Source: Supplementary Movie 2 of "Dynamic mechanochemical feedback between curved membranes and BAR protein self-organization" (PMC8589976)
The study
The authors make a synthetic, fluorescent lipid bilayer on a thin stretchable silicone (PDMS) membrane, stretch and release it so that it is compressed sideways, and study by imaging and modelling how the BAR protein Amphiphysin interacts with curved membrane.

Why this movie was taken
It is part of the basic description of the system, showing the bilayer after release of the stretch. There are no cells. Only the membrane marker is shown, in grey; the standard mix is DOPC:DOPS:DOPA 3:2:1 with 0.5% rhodamine-labelled lipid. No protein channel is shown and no protein injection is mentioned for this movie. A fluid bilayer forms inside each hexagon of the pattern, and a lipid monolayer outside it. In the general protocol the bilayer is stretched isotropically for 120 s (5-8% strain), then released over 300 s. Spinning disk confocal, 60x, focused by hand slightly above the bilayer plane; printed clock 0 to 59 s, about 1 s per frame. The inset at lower left magnifies the green box. Scale bar 5 µm.

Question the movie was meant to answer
What does the bilayer look like after the stretch is released, and how do any structures on it behave over about a minute?

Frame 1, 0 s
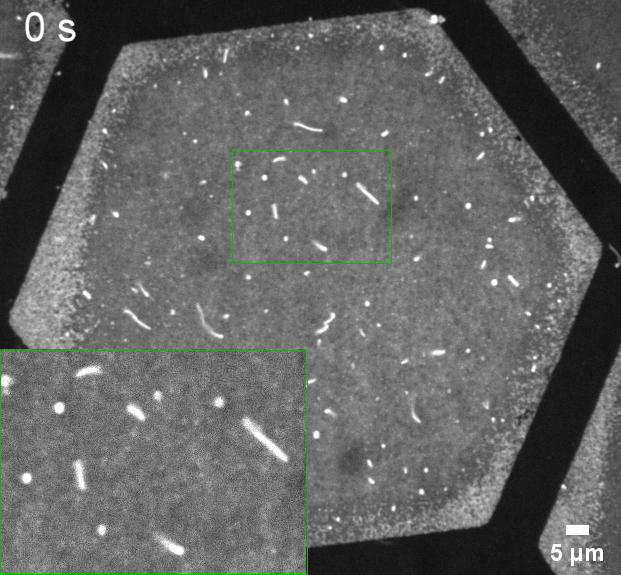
This is a cell-free model of a plasma membrane: a fluid lipid bilayer resting on stretchable silicone, with a thin water film probably between them. Rhodamine-lipid reports where membrane is and how much of it is stacked in the light path. The bilayer fills each hexagon, while the lipid monolayer between hexagons contributes much less signal and looks nearly black.

Isolated lipid bilayers rupture beyond about 2-4% area strain (PMC8564416), and modelling of adhered membranes predicts that surplus area from compression leaves the plane as tubules, or as necked buds if it also encloses water (PMC4490354). With no protein shown, the movie asks what shapes compression alone produces and how they behave.

The membrane has already been compressed, and its excess area appears to be stored in many separate protrusions: straight or gently curved tubes, mostly up to about 6-7 µm long but reaching about 9-10 µm in the longest, to the left of centre, alongside compact spots that could be buds, short tubes or tubes seen end-on. Their true diameter is probably below optical resolution. Some tubes fade toward one end, suggesting that part lies out of focus or moves during exposure. Between them the bilayer looks continuous. The granular, brighter rim probably holds dense small lipid structures or adhering vesicles. Some spots inside could also be adsorbed vesicles, which one frame cannot exclude.

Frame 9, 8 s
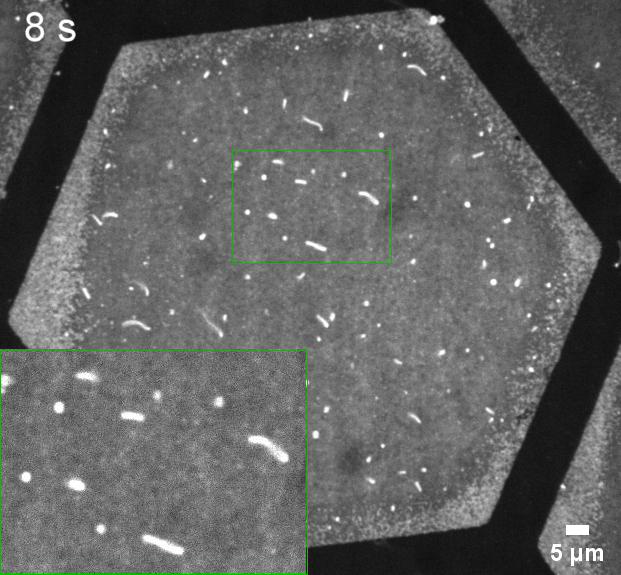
The compressed bilayer's tubes behave as flexible tethers, each rooted in the flat membrane at one end and free in the water above. In the magnified area, the longest tube keeps its lower end fixed while the rest bends, straightens and curls within a second or two. Its neighbours likewise pivot about one end. This irregular, back-and-forth motion fits thermal fluctuation, with no protein shown to drive it; tubes tens of nanometres wide are expected to bend gently over micrometres, as seen here.

Apparent length mostly reports tilt: one short tube shrinks to a spot by 3 s and is a rod again by 7 s, in a new orientation, probably after pointing upward. Some spots near the rim also swing out into tubes, so they were tubes all along. Other spots stay compact and in place, fitting buds or stuck vesicles.

No overall loss of tubes is evident, so the flat bilayer is not measurably reabsorbing its stored area over 8 s, suggesting low tension.

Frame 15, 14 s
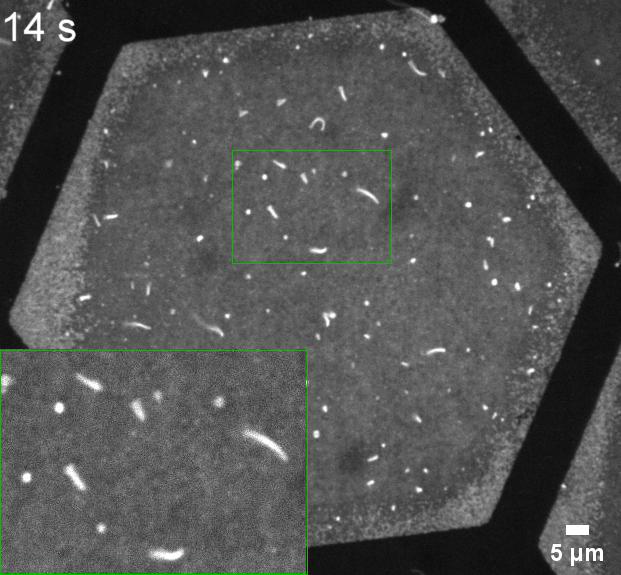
The tubes keep fluctuating about fixed roots, and the stored membrane shows no net growth or retraction. In the magnified area, the short tube at lower left swings round by a few tens of degrees over 6 s while its lower end stays put. The long tube's root also holds while its free end bends back and forth, then blurs at 13 s, probably as it rises out of focus. Above the magnified area, another tube curls into a hook roughly 3 µm across from 10-11 s and stays curled. Bending this tight under thermal forces is plausible only for a thin, soft tube; membrane tubules of about 44 nm radius in cells have a persistence length of about 3-5 µm (PMC5705721).

Toward the lower right, a spot opens into a tube about 4 µm long between 12 and 14 s, more likely by tipping into the focal plane than by growing. Several compact spots never open or move, strengthening the case for buds or stuck vesicles. The flat bilayer dims by about a sixth between 12 and 14 s after staying nearly steady, too abruptly for bleaching; a small focus shift away from its plane is likelier, so this does not show lipid loss.

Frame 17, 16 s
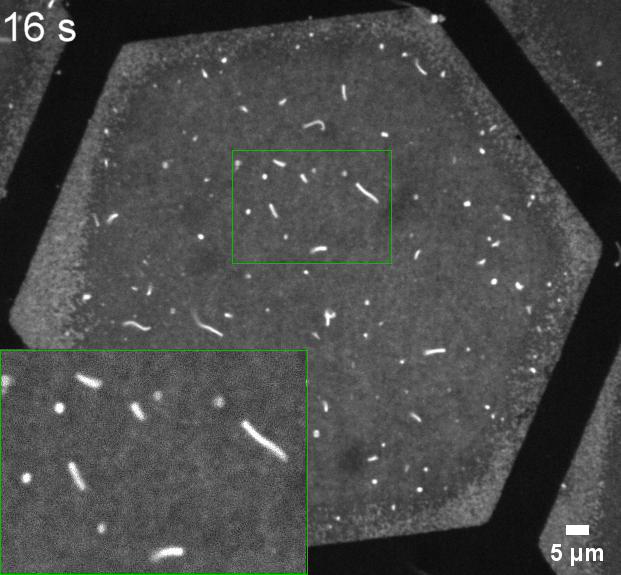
The tubes are soft enough to change shape within a second and then reverse, supporting thermal fluctuation over permanent curvature. The hooked tube above the magnified area keeps its right-hand end in place but uncurls by 16 s: its free arm extends about 1.5 µm outward, leaving only a small bend near the root. The earlier hook was therefore a passing shape. At the bottom of the magnified area, a short tube bends more deeply at 15 s, then arches the opposite way by 16 s. The longest tube there straightens about its fixed lower end. Slow bending over seconds is plausible for micrometre-long tubes dragged by water.

Just outside the magnified area's lower right corner, a spot opens into a rod about 2 µm long, so it was a tube, probably tipping into focus. Left of centre, the long tube shows about 8 µm of the 9-10 µm it had at 0 s; its fading free end probably tilts out of focus, so the difference need not be lost membrane. The compact spots in the magnified area remain in place, and no tube visibly detaches or is reabsorbed.

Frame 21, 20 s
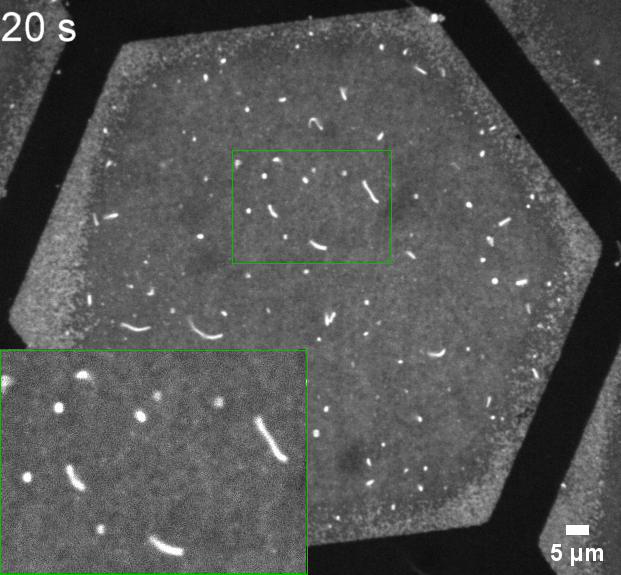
The tubes keep exploring shapes at random around fixed roots, with no common direction. The hooked tube above the magnified area curls again: its right-hand end holds while its ends close from about 4 to 2.6 µm apart, making a narrow hairpin by 20 s. The sharpest bend now lies farther from the root, which argues against a fixed kink.

At left, a tube with an S-bend loses it within a second, then bows into a single shallow arc. This fits a flexible filament in water, where short-wavelength bends relax faster than long ones. In the magnified area, the longest tube pivots roughly 20° about its lower end, while the bottom tube's left end swings about 2 µm.

Two short tubes there shrink toward spots as spots near the left and right rims open into rods. These opposite, simultaneous changes favour tilting over bilayer-wide lipid uptake or release, though small exchanges could go unseen. Compact spots stay put.

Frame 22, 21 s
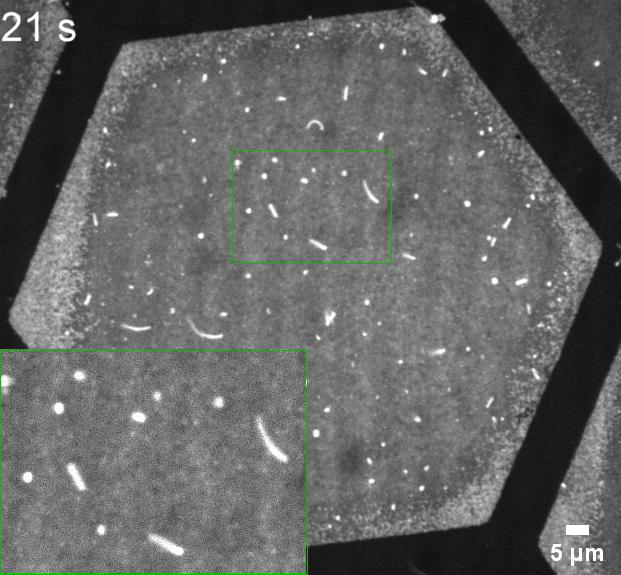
Bends in the tubes relax and reform within one second, without visible transfer of membrane. The hooked tube above the magnified area keeps its right-hand end while its narrow hairpin opens into an even arch, its ends about 3.3 µm apart. The sharp bend has spread along the tube, as bending elasticity would favour. In the magnified area, the short and bottom tubes lose their curvature, whereas the straight longest tube bows about its fixed lower end. These opposite changes fit independent thermal fluctuations rather than a shared flow or tension.

Toward the lower right, the upturned tube straightens and looks shorter but keeps its right-hand end, while its other end fades, probably by tilting out of focus. Some short rods near the rim pivot or shrink to spots. The long arc at left barely changes, consistent with slower relaxation of longer tubes. The flat bilayer looks slightly brighter, probably from refocusing, so this is not evidence of lipid gain.

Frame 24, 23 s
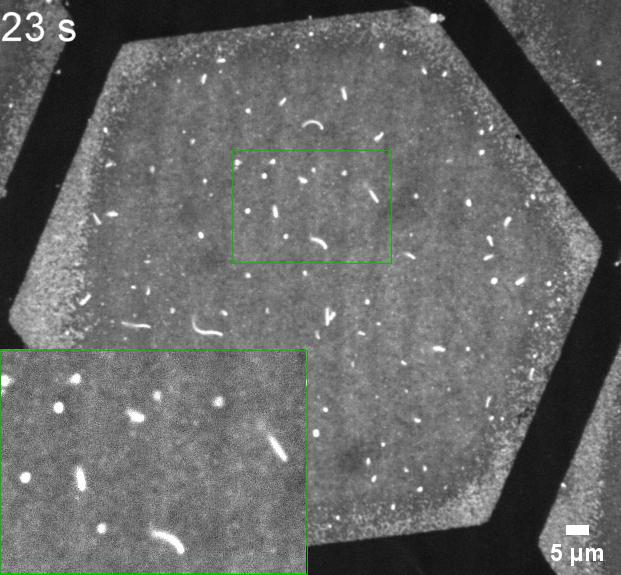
The tubes are swinging through depth as well as bending sideways. In the magnified area, the longest tube holds its lower end while its free half dims at 22 s and leaves only a sharp stub and a faint haze by 23 s. The haze along the tube's former line favours a tip rising out of focus over retraction into the bilayer, though it is not proof.

The bottom tube bends from straight into an arch, and the short tube pivots roughly 20° by 22 s and then pauses. The arch above the magnified area opens further, its ends now about 4.4 µm apart. At left, the long arc stays smooth until 22 s, then bends sharply near its faded end and reverses slightly near the other by 23 s, so short bends can form quickly on a slowly changing tube.

The central tube of the magnified area, which had rounded to a near-spot by 20 s, sprouts a tail again from the same root. Its compact shape was therefore probably a short tube pointing mostly upward, as in the first seconds of the movie. The other round spots stay round and fixed.

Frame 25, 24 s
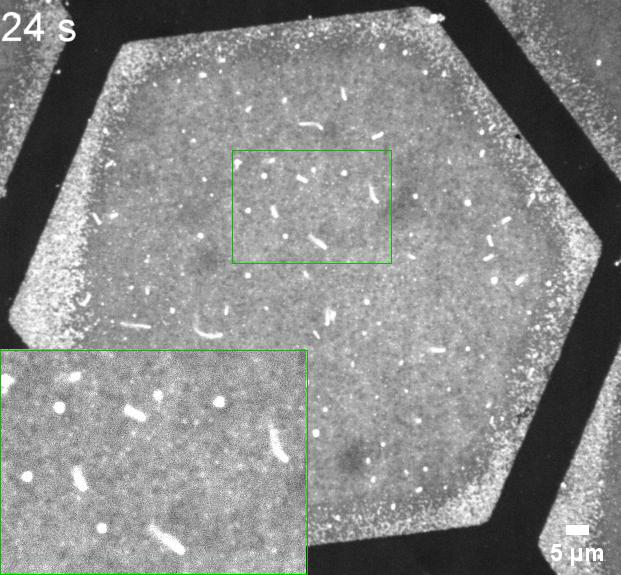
The longest tube in the magnified area had tilted rather than retracted. Within one second its free half becomes distinct again as a gentle curve, its lower end still fixed, so the hazy stub at 23 s was probably a tip pointing up out of focus. The flat bilayer and granular rim brighten together by about a third, which suggests refocusing toward the membrane rather than lipid gain, so small changes in apparent length need caution.

Bending again relaxes independently in each tube. The bottom tube goes from arch to straight rod, and the tube above the magnified area opens until its ends are about 5 µm apart, with only a bend near its right-hand root. At left, the long arc smooths out its sharp bend.

The central tube in the magnified area is again a clear rod about 2.5 µm long, so its rounding and lengthening are reversible. A spot near the long arc also opens into a rod, while two short rods higher up shrink to spots, again favouring tilt. The round, fixed spots persist.

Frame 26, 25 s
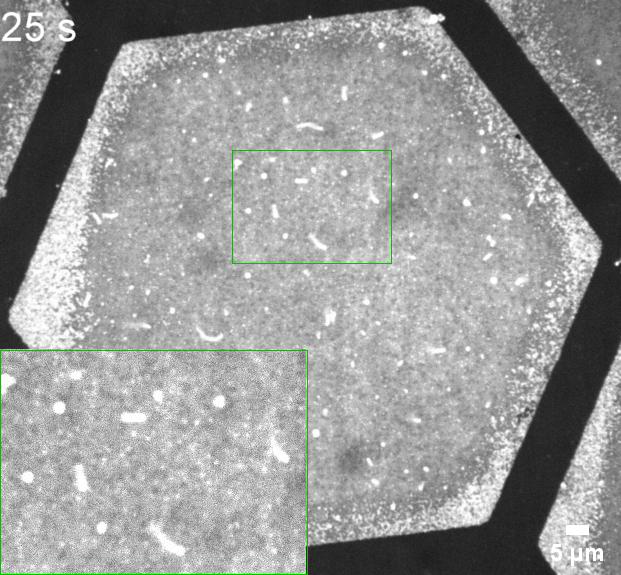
The tubes go on pivoting and bending about fixed roots. The central tube in the magnified area swings roughly 30° in one second around its right-hand end while staying about 2.5-3 µm long, as expected for a hinged tether rather than a bud or a stuck vesicle.

The straight tube near the left rim holds its right-hand end as the rest fades to haze, and the longest tube in the magnified area again dims toward its free end. Several short rods also shrink to spots. Because the flat bilayer looks brighter and more speckled, the focus probably moved closer to it, so some of this shortening may be raised membrane leaving focus rather than retraction. One tube at the left rim nevertheless lengthens to about 3 µm, so focus alone does not explain everything.

Bending remains independent: the long arc becomes a more symmetrical bow, the bottom tube curves again, and the tube above the magnified area spreads its bend into a shallow arch. The round, fixed spots persist.

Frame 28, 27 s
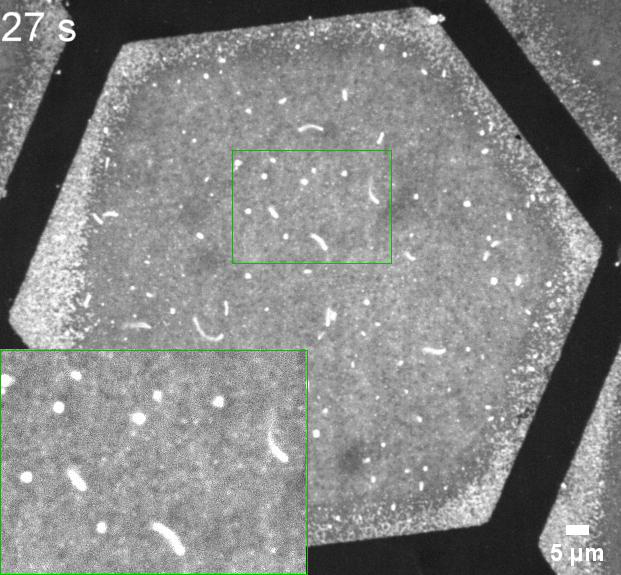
The tubes keep their stored membrane while they swing and flex, and the loss of length at 25 s was mostly apparent. By 27 s the longest tube in the magnified area shows roughly 6 µm again, curving from its fixed lower end into a fading tip, and the long arc at left regains its free arm and bows deeply. The flat bilayer and rim dim together, so focus probably moved upward, bringing raised membrane back into view.

Focus cannot explain everything: the hinged tube in the magnified area shortens at 26 s and becomes a near-spot at its right-hand root by 27 s, probably by tilting upright, while spots beside the long arc and just outside the magnified area open into rods.

The bottom tube sags more at 26 s, then arches the opposite way one second later, while the short tube pivots about 25° around its lower end over both seconds. These independent, reversible motions still fit thermal fluctuation. The round, fixed spots persist.

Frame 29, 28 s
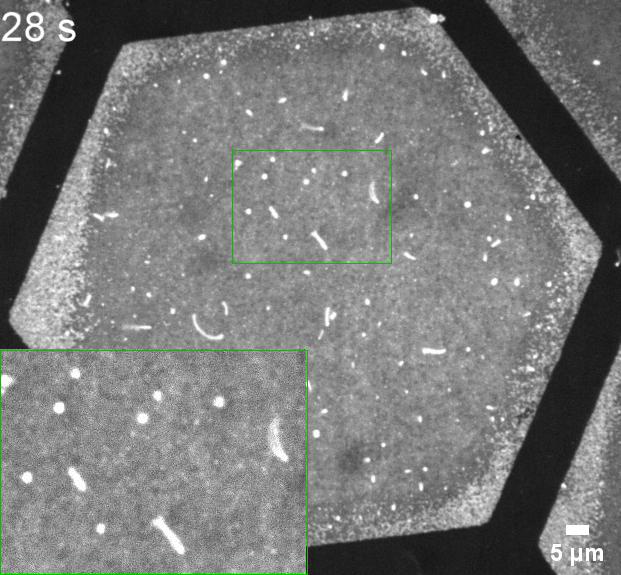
The tubes bend quickly enough to move within a single exposure. In the magnified area, the longest tube keeps its lower end sharp while its free half spreads into a hazy crescent over 1 µm wide, much broader than the thin line at 27 s. A tip sweeping sideways during the exposure, perhaps also tilting out of focus, explains this better than a real widening of the tube.

Bends relax elsewhere without obvious loss of membrane. The bottom tube goes from arch to straight rod, its lower right end fixed, and the tube near the left rim also straightens. The arch above the magnified area flattens while its left arm fades, probably by tilting. The hinged tube now appears as a round spot at its root, probably nearly upright, showing again that a round shape in one frame does not identify a bud.

The short tube in the magnified area and the long arc barely change, so the motion remains independent. No tube visibly detaches.

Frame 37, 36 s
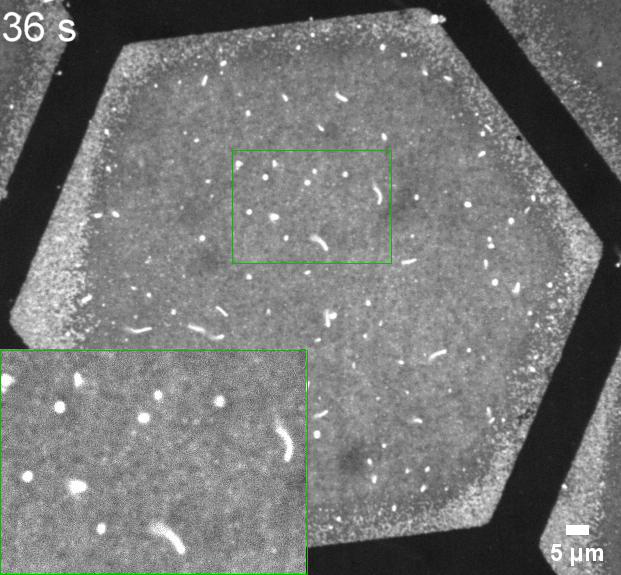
Over these 8 s most tubes reorganise about fixed roots, but one long tube all but disappears from view. The tube above the magnified area, about 6 µm long at 28-30 s, fades along its free arm, shrinks to a single spot at its right-hand root by 32 s and shows only a stub under 2 µm at 36 s. The fading arm favours tilting upright, but partial retraction remains possible.

The long arc at left holds its right-hand root while its deep bow opens into a nearly straight tube more than 9 µm long by 31-32 s, then bows shallowly. By 36 s its middle has faded while both ends stay bright, so the middle has probably arched out of focus or is moving too fast for the exposure. The tube near the left rim reverses its bow, arguing against fixed curvature.

In the magnified area, the longest tube recovers to about 6 µm at 31-33 s, then shortens to about 4.5 µm. The short tube swings, then collapses between 33 and 36 s into a blob near its lower end, probably tipping upright. The central tube flickers between spot and short rod, and the upper left tube, rounded since about 21 s, grows a tail by 36 s. Both were rods at 0 s, so five tubes and five round spots can still be told apart there.

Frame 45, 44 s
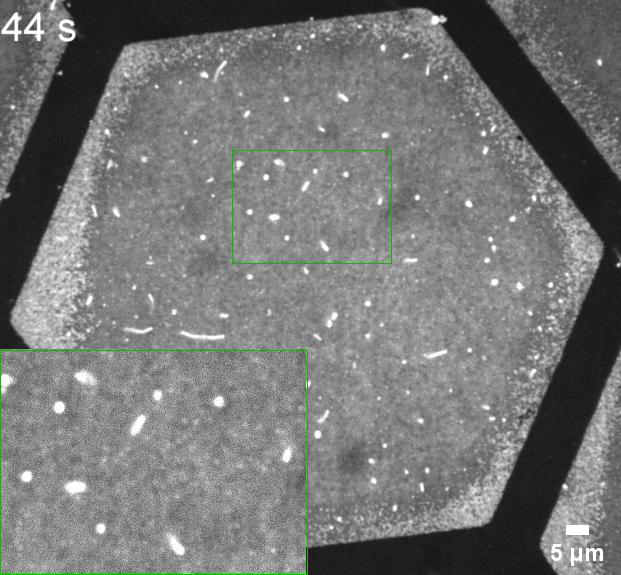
The tubes again swap apparent length independently, without visible bilayer-wide loss of stored membrane. At left, the long arc whose middle had faded at 36 s is continuous by 37 s, passes through an S-shape, turns its free end up at 43 s and is nearly straight, about 9.5 µm long, at 44 s. It was therefore one intact tube, its middle out of focus or moving, with its right-hand root fixed.

In the magnified area, the longest tube's free half shortens and dims in steps, from about 4 µm at 38-42 s to a stub of roughly 2 µm above its fixed lower end, either tilting upward as at 23 s or partly retracting. Other tubes recover: the short tube that had collapsed to a blob reopens over 39-44 s as a rod about 2.5 µm long, and the central tube lengthens to about the same. The bottom tube hooks by 40 s, then opens out and shortens.

Near the upper left rim, a tube seen as a rod at 0 s, then mostly rounded, extends to about 4.5 µm by 44 s. A tube can therefore look like a spot for tens of seconds and still reopen.

Five other spots in the magnified area stay round and still, making buds or stuck vesicles likelier for them; very short tubes remain possible.

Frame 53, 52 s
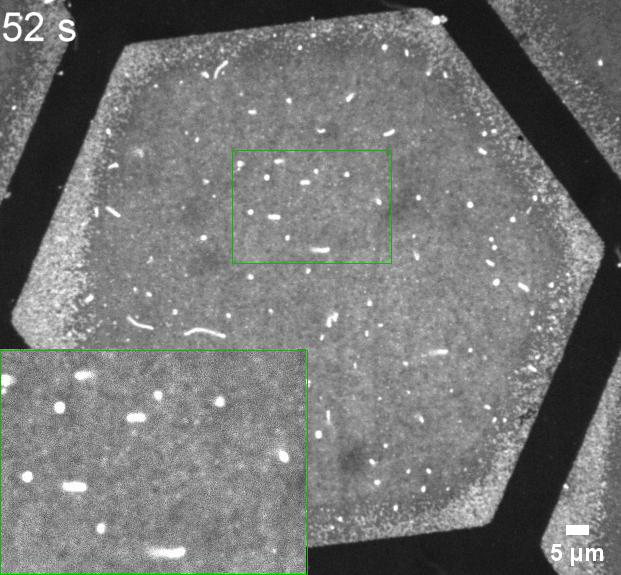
The long tubes reverse their bends over several seconds around intact roots, again without a fixed curvature. At left, the long tube sags at 45 s, develops a sharper bend with its free arm raised at 47 s, passes through a shallow S-shape at 48 s and arches the opposite way by 51 s, its right-hand root in place. The tube near the left rim also loses its sag, lifting its left end by 51-52 s. Shorter tubes can reorient faster: the central rod in the magnified area collapses to a spot, then reopens between 51 and 52 s along a new direction. This contrast fits thermal bending, since water drag makes longer bends relax more slowly.

The bottom tube there pivots about its right-hand end and lengthens to about 4 µm, probably by tilting flatter, though lipid uptake is not excluded. No tube there regains the earlier 6 µm, so partial retraction of the longest remains possible. Five spots stay round and fixed, further favouring buds or stuck vesicles.

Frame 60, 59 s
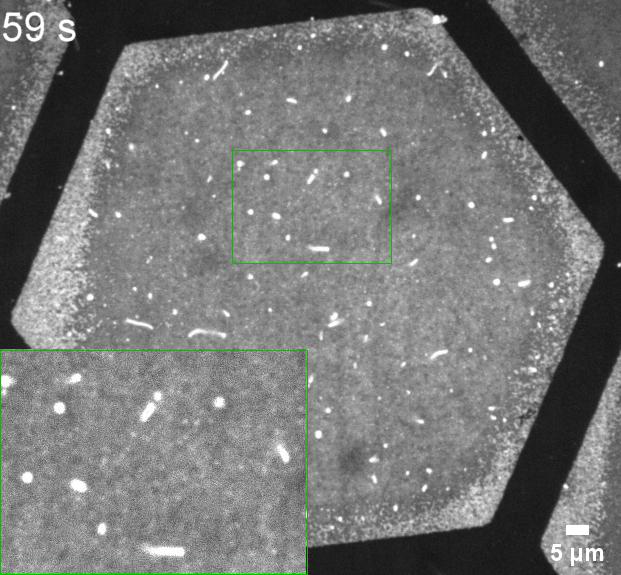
The tubes end the minute still hinged and flexible, with no bilayer-wide reabsorption. In the magnified area, the central rod, about 2.3 µm long, swings roughly 130° about one fixed end over 7 s, shrinking nearly to a spot at 56 s, probably by tipping upward midway. Such a wide turn suggests a freely swivelling root, plausible in a fluid bilayer. Its free end reaches a round spot without visibly displacing or merging with it.

At left, the tube near the rim goes from sagging to arched by 56 s, then nearly straightens. The long tube keeps its right-hand root while its middle fades and returns. The bottom tube straightens to about 5 µm from a fixed right end, and a spot near the upper right rim opens into a tube.

Five round spots persist, fitting buds or stuck vesicles. Across the bilayer the protrusions number about 60, as at the start, but only about 7 look longer than 3 µm, against 11-12 in the first seconds. The longest tube in the magnified area is still a stub, and the once-hooked tube above it is a spot. The membrane may thus be shifting slowly from long tubes toward shorter shapes, although tilt and focus could account for part of it. With no protein shown, compression probably suffices to produce these shapes.

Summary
Isolated lipid bilayers tolerate only a few percent area strain (PMC8564416), so the surplus left by compression probably leaves the plane as protrusions, here reported by rhodamine-lipid. Tubes and compact spots are already present at 0 s, so their formation is not seen. Each clearly followed tube acts as a soft tether, fixed at one root and free elsewhere. One tube curls into a hairpin by 20 s, reopens to a shallow bend by 24 s, then shrinks to a spot at its root by 32 s and stays short. The long tube at left bows, straightens and arches the opposite way (51 s), yet spans 9-10 µm whenever it lies in focus. Independent, reversible motion with no protein shown fits thermal fluctuation. Tubes also tip through depth, so apparent length is unreliable: the magnified area's longest tube is a stub with a hazy tip at 23 s, is about 6 µm again by 27-33 s, then shortens and stays near 2 µm from 44 to 59 s, perhaps by partial retraction. Five round spots there stay put, and all five tubes there were already rods at 0 s. Protrusions number about 60 throughout, but those longer than 3 µm fall from 11-12 to about 7.

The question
Partly answered, clearly for shape and motion. After release, the bilayer looks continuous and carries scattered tubes, from short rods to about 10 µm, and round spots that could be buds, very short tubes or stuck vesicles (0 s, 59 s). Tubes bend and pivot about fixed roots within seconds (20 to 24 s, 52 to 59 s), while most round spots hold shape and position. The number of protrusions lasts the minute, with a modest drift toward shorter shapes. This movie starts after release and cannot itself show that compression made the structures. A companion movie of the same study does: the stretched bilayer has almost no protrusions, and over a hundred appear as the stretch is released. True length, tube radius and the nature of the round spots stay unresolved, because of tilt, focus changes and limited resolution.

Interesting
First, roots stay in place for a minute although the bilayer is fluid. Substrate adhesion or defects may pin the necks, while the wide turn of the central rod (52 to 59 s) suggests they swivel. Fixed position is well supported; pinning is a guess. Tracking roots over longer times and at different adhesion strengths would test it.

Second, round spots and tubes coexist, often within micrometres, and long tubes grow fewer while protrusions do not. In a longer companion movie of this preparation, described by the authors as tubes relaxing to buds, rods are clearly fewer within about two minutes, so the drift here may be the start of that relaxation. The drift is measured; its cause is uncertain, because one tube near the upper left rim looked like a spot for tens of seconds and then reopened. Fast z-stacks would separate relaxation from tilt, and bleaching single spots would show whether lipid flows in from the bilayer.

Third, the granular bright rim is uneven in width, broadest along the left side. In the companion release movie a similar rim is present before the stretch is released, so compression is not needed to make it. It may be a lipid reservoir that influences where area is stored; that role is speculative. Comparing tube density with rim width across many hexagons would test it.

